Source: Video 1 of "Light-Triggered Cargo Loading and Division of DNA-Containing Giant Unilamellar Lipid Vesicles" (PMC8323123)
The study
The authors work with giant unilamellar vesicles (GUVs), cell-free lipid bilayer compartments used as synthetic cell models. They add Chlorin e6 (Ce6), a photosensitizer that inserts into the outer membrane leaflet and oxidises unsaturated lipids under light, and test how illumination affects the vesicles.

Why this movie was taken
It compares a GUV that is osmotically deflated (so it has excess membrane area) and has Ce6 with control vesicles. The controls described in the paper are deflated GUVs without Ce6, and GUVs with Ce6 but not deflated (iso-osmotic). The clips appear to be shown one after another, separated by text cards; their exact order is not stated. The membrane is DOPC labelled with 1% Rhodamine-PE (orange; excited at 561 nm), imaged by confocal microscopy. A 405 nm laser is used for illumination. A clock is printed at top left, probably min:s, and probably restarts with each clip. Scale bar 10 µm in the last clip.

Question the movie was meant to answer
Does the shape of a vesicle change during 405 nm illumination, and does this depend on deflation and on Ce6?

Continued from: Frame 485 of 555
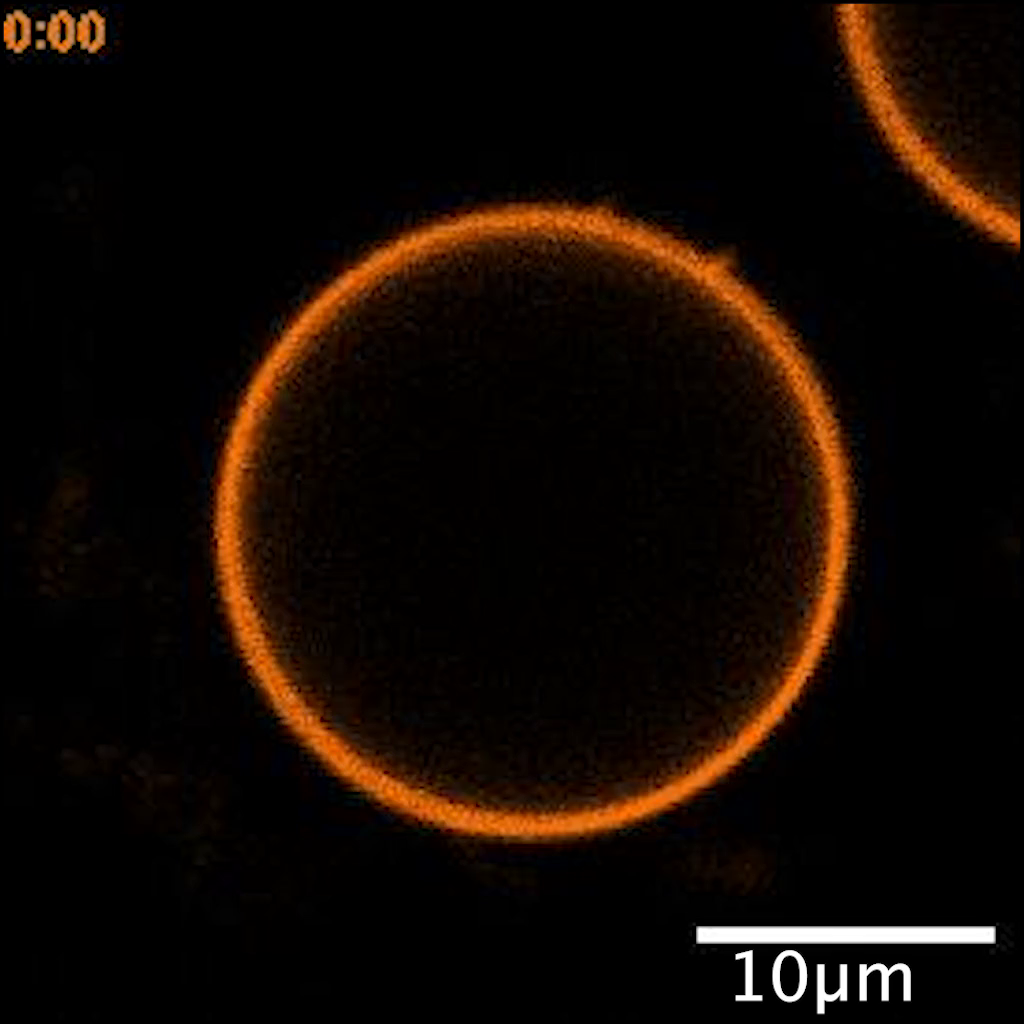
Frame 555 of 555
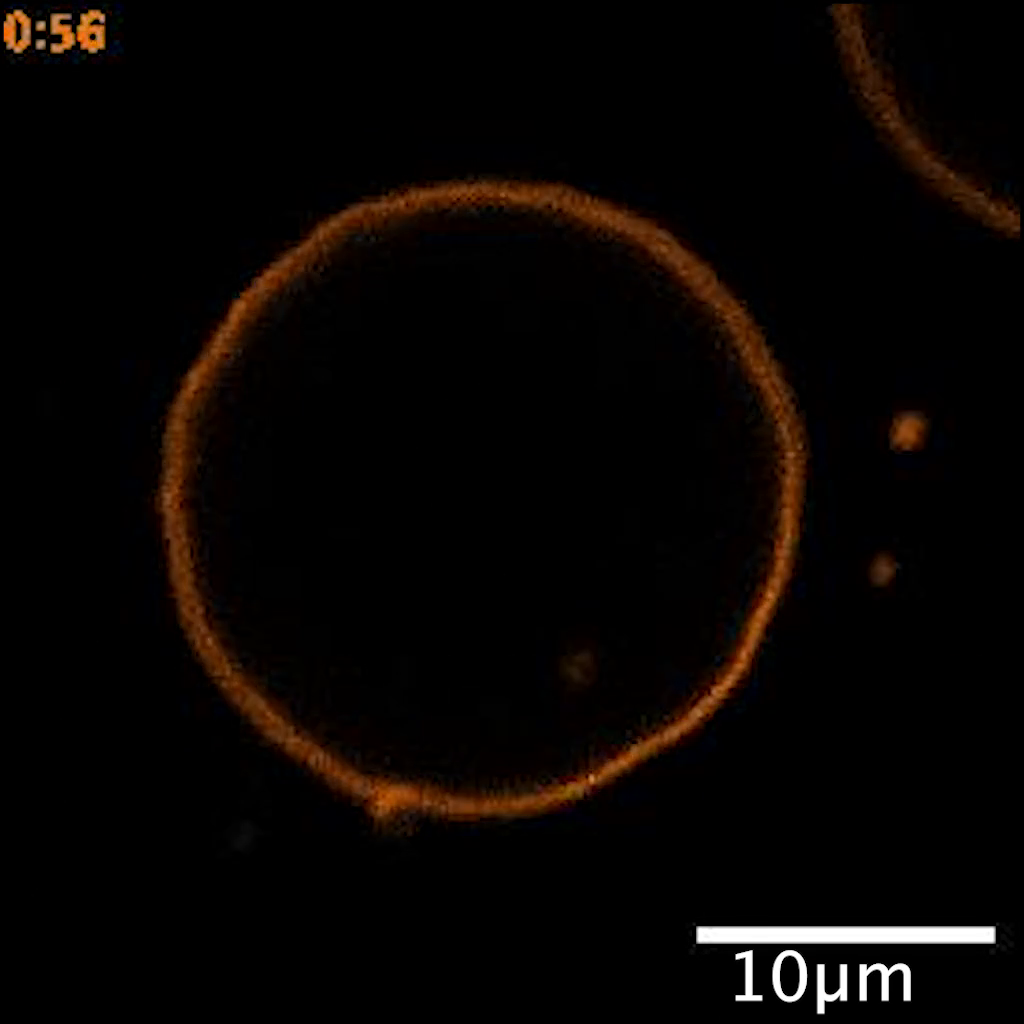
The Ce6-bearing, non-deflated vesicle does respond to 405 nm light, but it never forms a waist or divides through 56 s. Its section first narrows to about 19 µm at 6–8 s; the neighbour's shrinks at 8 s too, so the focal plane probably shifted. The outline is already wavy at 8 s, and by 10 s the smooth, 21 µm circle has become a wavy one nearly 24 µm wide. Oxidation has probably enlarged the bilayer enough to slacken it, so the "unless" in my last note applies. If volume is unchanged, flattening into a wider disc would need only about 2% more area, and a shift of focal plane could not explain the waviness.

Outward protrusions appear along one flank at 12 s, and the body then narrows and smooths, returning to about 21 µm by 18 s, when one protrusion is a tubule about 3 µm long. This timing suggests that the new area is being packed into protrusions or shed, though the drifting specks cannot be traced to this membrane. Small buds come and go on the rim afterwards, while the width holds steady. The outline is rounder at 28–38 s, then slightly flattened in places, suggesting some remaining slack.

Ce6 plus light can thus remodel a membrane, but two-lobed budding appeared only in the deflated vesicle; each condition rests on one example.

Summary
These protein-free vesicles take their shape from membrane area, enclosed volume and leaflet asymmetry. Deflation provides slack; Ce6 under light probably expands the outer leaflet by oxidising DOPC, favouring outward curvature.

The deflated, Ce6-bearing vesicle began as one elongated, indented compartment. Its waist was faint at 6 s, then tightened steadily: about 7 µm wide at 7 s, 6 µm at 10 s and 4 µm at 13 s. By 15 s its two unequal, nearly spherical lobes had no resolvable opening between them; they barely changed through 21 s.

Without Ce6, a deflated vesicle fluctuated for 57 s before illumination without dividing; the dents and waists that could be followed reopened within seconds. Under 405 nm light it stayed one compartment to the end of its clip at 54 s, although a dent at 28 s became a lasting inward pocket.

The iso-osmotic, Ce6-bearing vesicle changed from a smooth circle to a wavy outline by 8–10 s, showed outward protrusions from 12 s while its width returned to the starting value, then stayed roughly round with small rim buds through 56 s. Oxidation probably created modest slack.

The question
The movie answers partly. Vesicle shape does change during 405 nm illumination, and conversion into two lobes occurred only with both deflation and Ce6 (frames 51–143, closing between 7 and 15 s). The illuminated Ce6-free vesicle did not divide (frames 341–433), and its unilluminated baseline (frames 194–290) shows that slack membrane fluctuates anyway. The iso-osmotic Ce6 vesicle remodelled without forming a waist (frames 484–555), so deflation affects the kind of change rather than whether any occurs. Each condition rests on one vesicle, with no dark control for deflated Ce6 vesicles. The card says "division", but a sub-resolution neck may remain.

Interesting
1. The two lobes may still be joined. Their stable contact could be a closed neck or two separate adhering vesicles; I cannot tell which. In the paper's companion movie of a DNA-loaded vesicle, the two halves later stand visibly apart, with small buds left between them, so separation is plausible but is not shown here. Bleaching Rhodamine-PE in one lobe and watching for recovery from the other would test membrane continuity; a soluble lumen dye would test for an open channel.

2. The Ce6-free vesicle formed an inward bud under light (28–33 s, still there at 54 s), opposite to the outward budding expected with Ce6. The same flank also bowed inward before illumination, at 57 s of the baseline. Residual leaflet asymmetry or weak oxidation sensitised by Rhodamine-PE could contribute; in other work, pure DOPC vesicles that carry protrusions show no preference for inward or outward ones (PMC6081385). I am fairly confident of the pocket, but not its cause. Z-stacks of many vesicles, with and without light and at lower dye content, would help.

3. The iso-osmotic vesicle's slack was largely transient: it was waviest at 10–12 s, just as protrusions appeared, and rounder from about 20 s. New area may be packed into buds or shed, or leakage may alter volume; I am moderately confident in area growth, although a focal shift probably affected its apparent size at 6–8 s. Micropipette aspiration with a lumen dye could separate area gain from volume loss, and a hydrogenated lipid would test the need for double bonds.

